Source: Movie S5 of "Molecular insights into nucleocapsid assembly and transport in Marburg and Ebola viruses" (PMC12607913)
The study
The authors express fluorescently labelled proteins of Marburg virus (MARV) and Ebola virus (EBOV) in cultured cells and use live-cell imaging to study how viral nucleocapsid proteins assemble into nucleocapsid-like structures and how these move in the cytoplasm.

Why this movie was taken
It is part of a protein-exchange experiment, in which one protein of a set is replaced by its counterpart from the other virus. Huh-7 cells (human liver line) were transfected with plasmids for MARV NP, VP35 and VP24, plus EBOV VP30 fused to GFP in place of MARV VP30. No infectious virus and no drug is mentioned for this movie. The single greyscale channel is GFP, so bright signal shows where EBOV VP30-GFP is. Imaging began from 20 h after transfection; for this experiment the paper gives one image every 3 s for 3 min, which fits the 60 frames. One panel; no clock or scale bar is visible in the frames supplied. The large flat grey areas are not explained in the paper.

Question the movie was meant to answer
When EBOV VP30-GFP replaces MARV VP30 alongside the MARV proteins, where is the GFP signal, and how, if at all, does it move?

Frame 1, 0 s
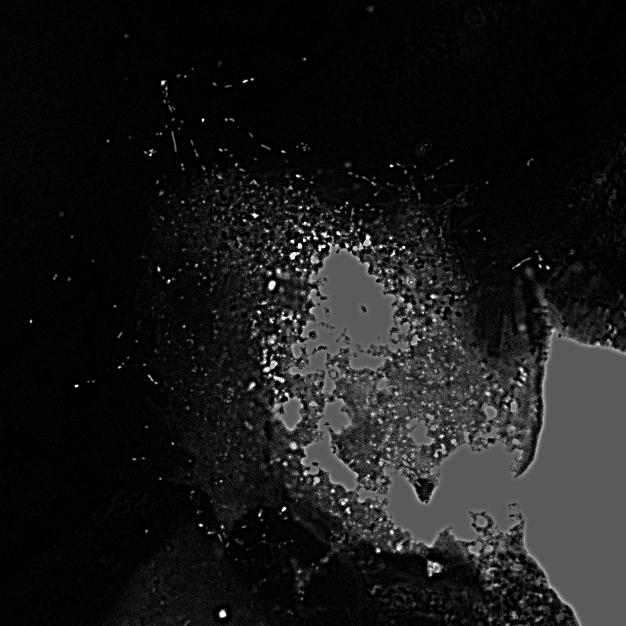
The system is a Huh-7 liver cell making the parts of a filovirus nucleocapsid without any virus. In filoviruses NP coils into a helix, VP24 and VP35 help condense it into a rigid rod, and VP30, a transcription factor, binds NP. Assembly is concentrated in NP-rich inclusion bodies near the nucleus; in other work, finished rods leave these and travel through the cytoplasm on polymerizing actin. Here NP, VP35 and VP24 come from MARV, while the tagged VP30 comes from EBOV. The experiment therefore asks whether the foreign VP30 can join MARV structures and ride with them.

At the start, EBOV VP30-GFP is already unevenly distributed. It forms dense puncta and larger clumps in the central cytoplasm, and small dots and short, straight rods toward the thin cell margin, several lined up end to end along narrow paths that are probably protrusions or cell edges. The rods suggest that VP30 has joined nucleocapsid-like structures, probably by binding MARV NP, although NP itself is unlabelled. The flat grey areas among the central clumps may be inclusion bodies, and the largest a bright neighbouring cell, if they are clipped, saturated signal; their content cannot be read. One frame cannot show movement, so whether the rods are being transported remains open.

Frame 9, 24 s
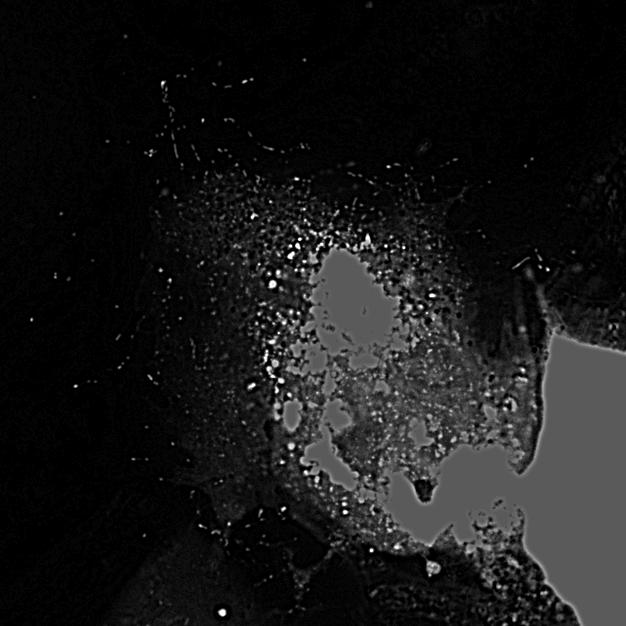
Small VP30-GFP structures are already travelling along directed paths. In the thin, sparse cytoplasm facing away from the bright neighbour, one faint dot glides steadily along the cell edge at about one of its own widths every 3 s, and another close by runs the opposite way. Random jostling would not hold a heading through so many images. In other work, nucleocapsid-like structures move over long distances on polymerizing actin, and VP30 without a nucleocapsid moves randomly over short distances [PMC6923871]; these dots therefore probably carry EBOV VP30 on MARV nucleocapsid-like structures, although actin is unlabelled.

The far-edge chain is a track as well as a tether. What looked like one long rod opens a gap within about 12 s and becomes two rods end to end, the longer sliding toward the cell body along its own axis, more slowly than the free dots. Several neighbouring dots and rods hold still, so this is not field drift.

Between the large clumps, puncta are more crowded and less mobile: most keep their place from one image to the next, and only part of them is replaced over 24 s. The clumps themselves stay put, as expected of bulky inclusion bodies.

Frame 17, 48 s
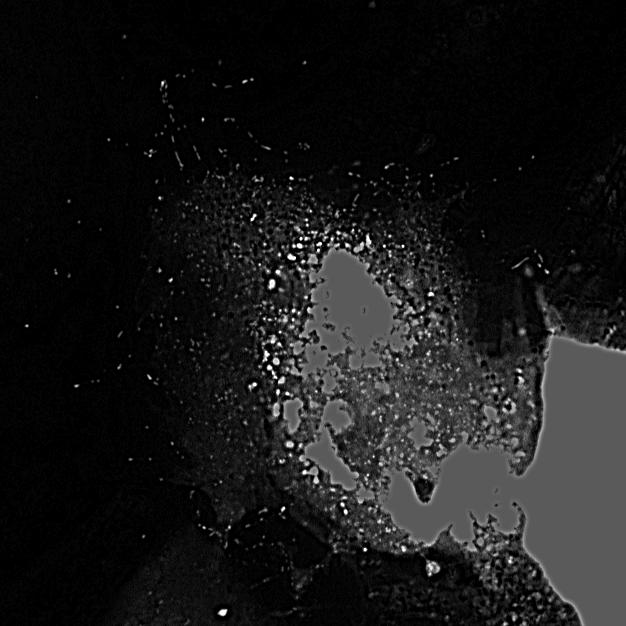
Sliding along confined paths continues at the far edge. The longer VP30-GFP rod keeps creeping toward the cell body until, near 48 s, its leading end meets a fixed dot and it stops, having moved about its own length in 48 s. The shorter rod behind it follows until about 36 s, then turns back outward on the same line. A reversal of one rod beside fixed neighbours argues for movement within a narrow protrusion rather than drift or whole-edge retraction; what drives it is not labelled. Other marginal dots and rods hold their places. EBOV VP30 stays on the moving rods without obvious loss, as expected if it is bound to the MARV NP scaffold.

In the thin cytoplasm, dots again travel straight for 15 s or longer, some along the edge and some obliquely inward or back, so transport has no single direction. This part of the cell turns over far faster than the crowded cytoplasm between the clumps, where many puncta remain recognizable at 24 s. The large clumps keep their positions, with small changes only at their ragged borders; release of nucleocapsids cannot be read from these.

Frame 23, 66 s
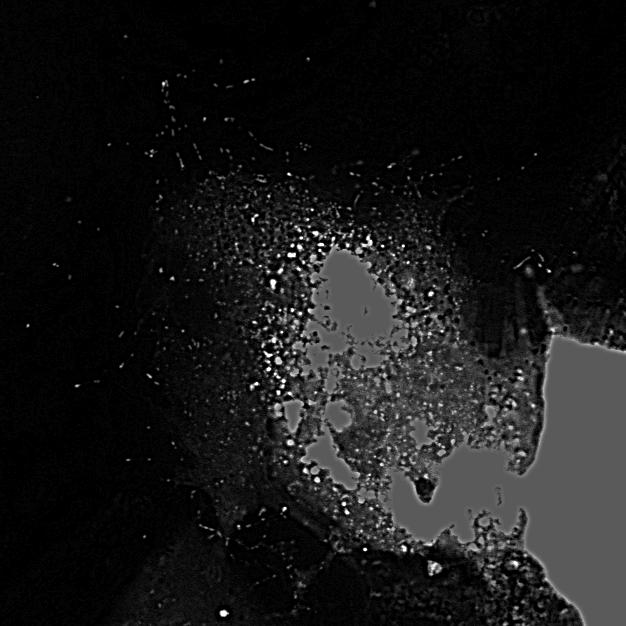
Directed transport of small VP30-GFP structures is sustained, not a brief event. The dot that set out along the cell edge at the start completes a nearly straight course of about 15 of its own widths in 57 s, and a brighter one now runs parallel to the edge at a similar pace. If the short single rods are one nucleocapsid long, about 0.9 µm, this pace is near 0.1 µm/s, within the 0.01-0.5 µm/s reported for MARV nucleocapsid-like structures [PMC6923871]; the scale is my guess.

Mobility also depends on place and, less strongly, on size. In the thin cytoplasm most dots have left their spot within 3 s. Between the clumps most small puncta keep it over 3 s, and the larger round bodies are more persistent still, as expected if crowding slows bulky assemblies.

At the far edge, the rod parked against its fixed neighbour develops a gap and now looks like two pieces end to end, so it probably holds more than one assembly. The short rod behind it continues outward. The large clumps remain in place.

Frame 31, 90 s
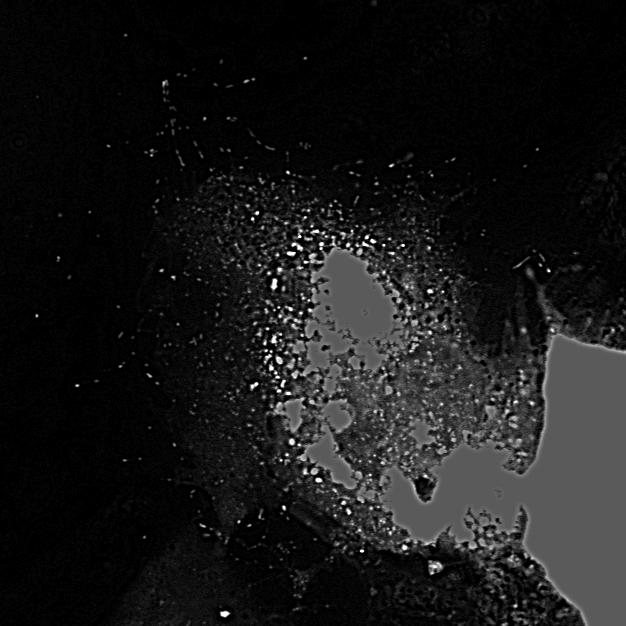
VP30-GFP structures keep running along the thin cytoplasm, and rods also move in the edge network. One bright dot travels obliquely toward the cell edge at about one width per image for nearly 30 s, the opposite heading to the dot followed before. Transport therefore runs both ways in the same region, which argues against a single cytoplasmic flow.

Along the lower edge, where rods lie in thin branching strands, several have shifted, turned or disappeared, and rods at the edge above the largest clump are also rearranged. These strands are probably fine protrusions or retraction fibres along which assemblies can slide. At the far edge the short rod reverses once more, near 78 s, and starts back toward the cell body, while the parked rods and several dots around it hold still.

The outermost isolated dot beside the cell starts to move toward it, by about two of its own widths, while others nearby stay put; it may ride a flexible filopodium.

Between the clumps, many puncta keep their places and the rest shift without a shared direction. The large clumps stay put; small gaps closing inside one probably reflect signal near the clipping limit rather than growth.

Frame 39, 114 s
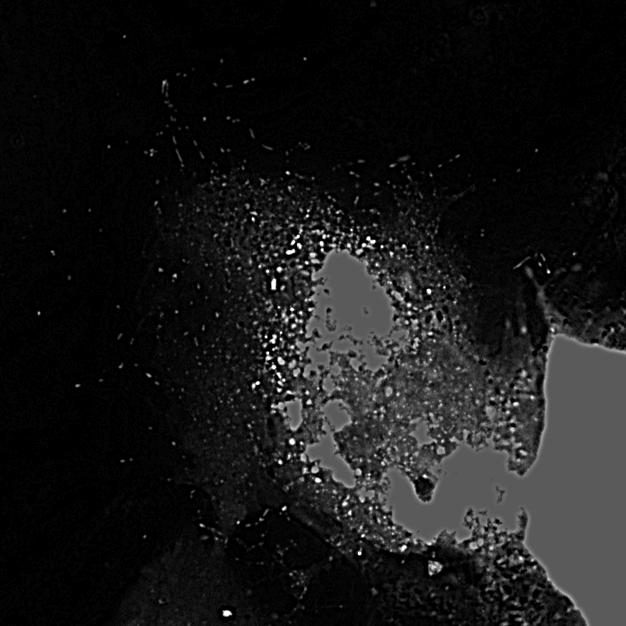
The VP30-GFP system keeps the same organisation: fixed clumps, a crowded and slowly changing zone between them, and active transport in the thin cytoplasm. Several dots there run along the edge for 15-20 s, some one way and some the other, at the earlier pace. The steadiness suggests a standing population of assemblies, with no visible wave of assembly or release.

At the far edge the short rod travels back toward the cell body along the same line, while the parked rod behind the fixed dot closes its gap and looks continuous again. Rods thus change position and contact without leaving the narrow path, and EBOV VP30 stays on them. Along the lower edge some rods are rearranged again. The outermost isolated dot continues toward the cell while several neighbours hold still, so this is not whole-field drift.

In the hazier, rounded area bordered by the clumps, perhaps cytoplasm lying over or under the nucleus, small puncta change more than the larger round bodies, but many stay recognisable.

Small gaps gradually open inside two large clumps. Isolated, immobile dots have dimmed too, so bleaching below the clipping limit is a likely cause, and loss of nucleocapsids cannot be inferred.

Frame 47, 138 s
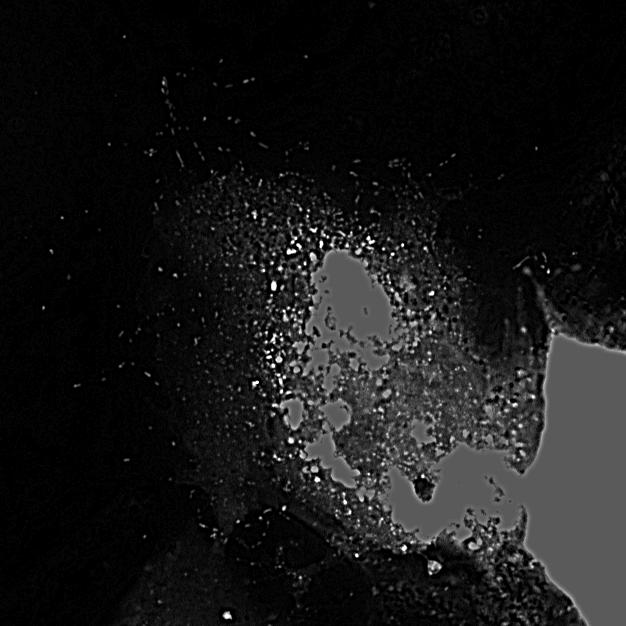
Transport of VP30-GFP structures continues, and the far-edge path shows it most clearly. The short rod reverses again and heads outward, while a dot that emerges at its inner end moves the other way, toward the cell body, and begins to pass alongside the parked rod. Two structures moving in opposite directions on one narrow path cannot be explained by stretching or retraction of the protrusion as a whole. They are probably separate assemblies moved or diffusing along it.

In the thin cytoplasm beside it, dots again run in short straight courses, one outward to the cell edge and others along it. EBOV VP30 therefore stays on moving assemblies more than two minutes into the recording, though the motor remains unlabelled. In the hazy area between the clumps, fine puncta and occasional short rods shift in no shared direction, while the larger round bodies beside them can still be recognised. Most isolated dots beside the cell hold their places; the outermost has continued toward the cell and is now slowing.

The gaps inside the upper and lower clumps widen. Immobile dots have lost roughly a quarter of their signal since the start, so bleaching below the clipping limit is the simplest cause; dissolution or release is not shown.

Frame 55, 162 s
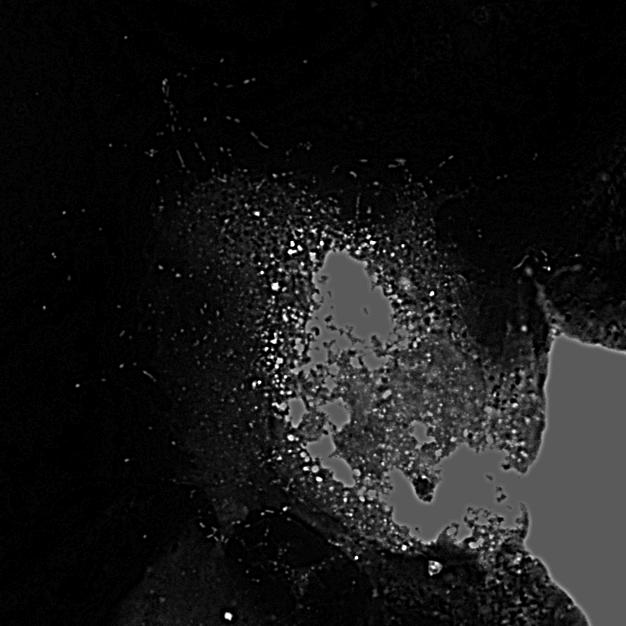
Small VP30-GFP structures are still running in the thin cytoplasm, now for nearly three minutes. One dot moves along the edge at about one width per 3 s through most of this interval, and a second takes a straight course the opposite way nearby. Between the clumps, small puncta shift without net flow and bulkier round bodies remain recognisable, so directed transport is clearest where the cytoplasm is thin and uncrowded. Weaker tracking in the dense zone means that runs there could be missed.

At the far edge the long rod stays parked. The dot that set out from the short rod's inner end passes alongside it and reaches the fixed dot beyond by about 153 s, while the short rod keeps sliding outward. Most isolated dots beside the cell hold their places, including the outermost, whose inward movement has stopped.

The small elongated clump narrows at its middle and now looks split in two, and gaps spread through the base of the upper clump. Gaps in the lower clump near the neighbouring cell partly close around 150 s and reopen. Bleaching probably sets the overall decline, with shifts in material or focus near the clipping limit adding fluctuation; true division of an inclusion body is not shown.

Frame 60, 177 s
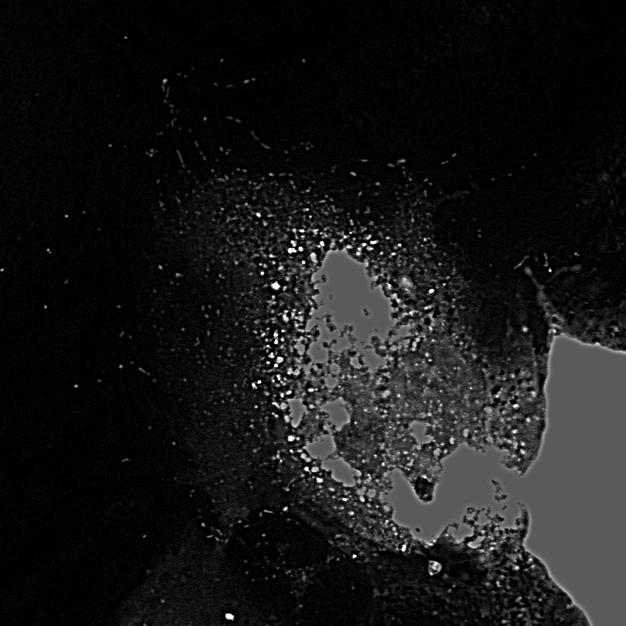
The VP30-GFP system ends the three minutes in the same steady state, so the exchange result can be stated: EBOV VP30 joins rod-like and bulky assemblies alongside the MARV proteins, and some of the small ones travel in a directed way. In the last 15 s dots in the thin cytoplasm still run along the edge, in both directions. At the far edge the long rod stays parked and the short one continues outward. A rod-like chain standing at the edge above the upper clump breaks up, leaving a short piece at its outer end and dots at its base, which fits separate assemblies on a shared path. Which force moves them is not tested.

Gaps widen slightly in the lower clump and at the base of the upper one, while the split elongated clump's halves stay in place. Immobile dots have lost about 30% of their signal over the whole recording, so this fits bleaching around the clipping limit, not division or release.

VP30-GFP is also depleted from round dark spots in the cytoplasm facing the neighbouring cell, possibly lipid droplets or vesicles, though image filtering may deepen them.

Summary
In filoviruses, NP forms a helix that VP24 and VP35 help condense into rods, and VP30 binds NP. Here EBOV VP30-GFP meets MARV NP, VP35 and VP24. From 0 s it marks central clumps (probably inclusion bodies), many puncta, and short rods at the thin margin, probably nucleocapsid-like structures.

For three minutes mobility depended on place and size. In the thin cytoplasm away from the neighbouring cell, small dots ran along straight paths in every interval, in both directions, at about one of their own widths per 3 s; one covered about 15 widths in 57 s. Between the clumps, small puncta mostly kept their places over 3 s and about half were still recognisable after 24 s; larger round bodies persisted better, and the large clumps stayed put. At the far edge, two rods end to end separated within 12 s. The longer slid about its own length toward the cell body and parked near 48 s; the shorter shuttled in and out on the same line. Clump signal fell and the elongated clump looked split by 162 s, but immobile dots also lost about 30%, and clipped signal cannot show disassembly, division or release.

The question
The movie answers both parts, short of mechanism. Location is clear: EBOV VP30-GFP lies in clumps, puncta and short rods, so it probably joins assemblies built by the MARV proteins. NP is unlabelled and no VP30-alone control is shown, so that binding is inferred.

Movement is directed for a subset. These runs are far more frequent than chance matching of dots would give. In other work, long directed runs mark nucleocapsid-like structures, while VP30 without them moves randomly over short distances [PMC6923871]. The exchange therefore appears compatible with transport. If a short rod is one nucleocapsid long (about 0.9 µm), the pace is near 0.1 µm/s, within published values, but no scale is given. Nothing here tests actin dependence.

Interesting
1. The short far-edge rod reverses near 36, 78 and 111 s, and from about 111 to 153 s a dot leaves its inner end and passes the parked rod in the opposite direction. Confidence is high for the movement, low for the cause: two-way transport in a protrusion, or diffusion along it. Labelled actin and membrane with faster sampling would test this.

2. The outermost isolated dot beside the cell moves toward it by about six widths from roughly 75 to 135 s and then stops, while some others barely move. It could ride a retracting filopodium. Confidence is high for the movement, low for the cause. A membrane marker would help.

3. Round spots lacking VP30-GFP in the cytoplasm facing the neighbouring cell are few early and more distinct late. They could be lipid droplets or vesicles excluding viral proteins, brought into view by movement or focus. Confidence is low, since filtering can create dark halos. A lipid-droplet dye and unfiltered z-stacks would help.

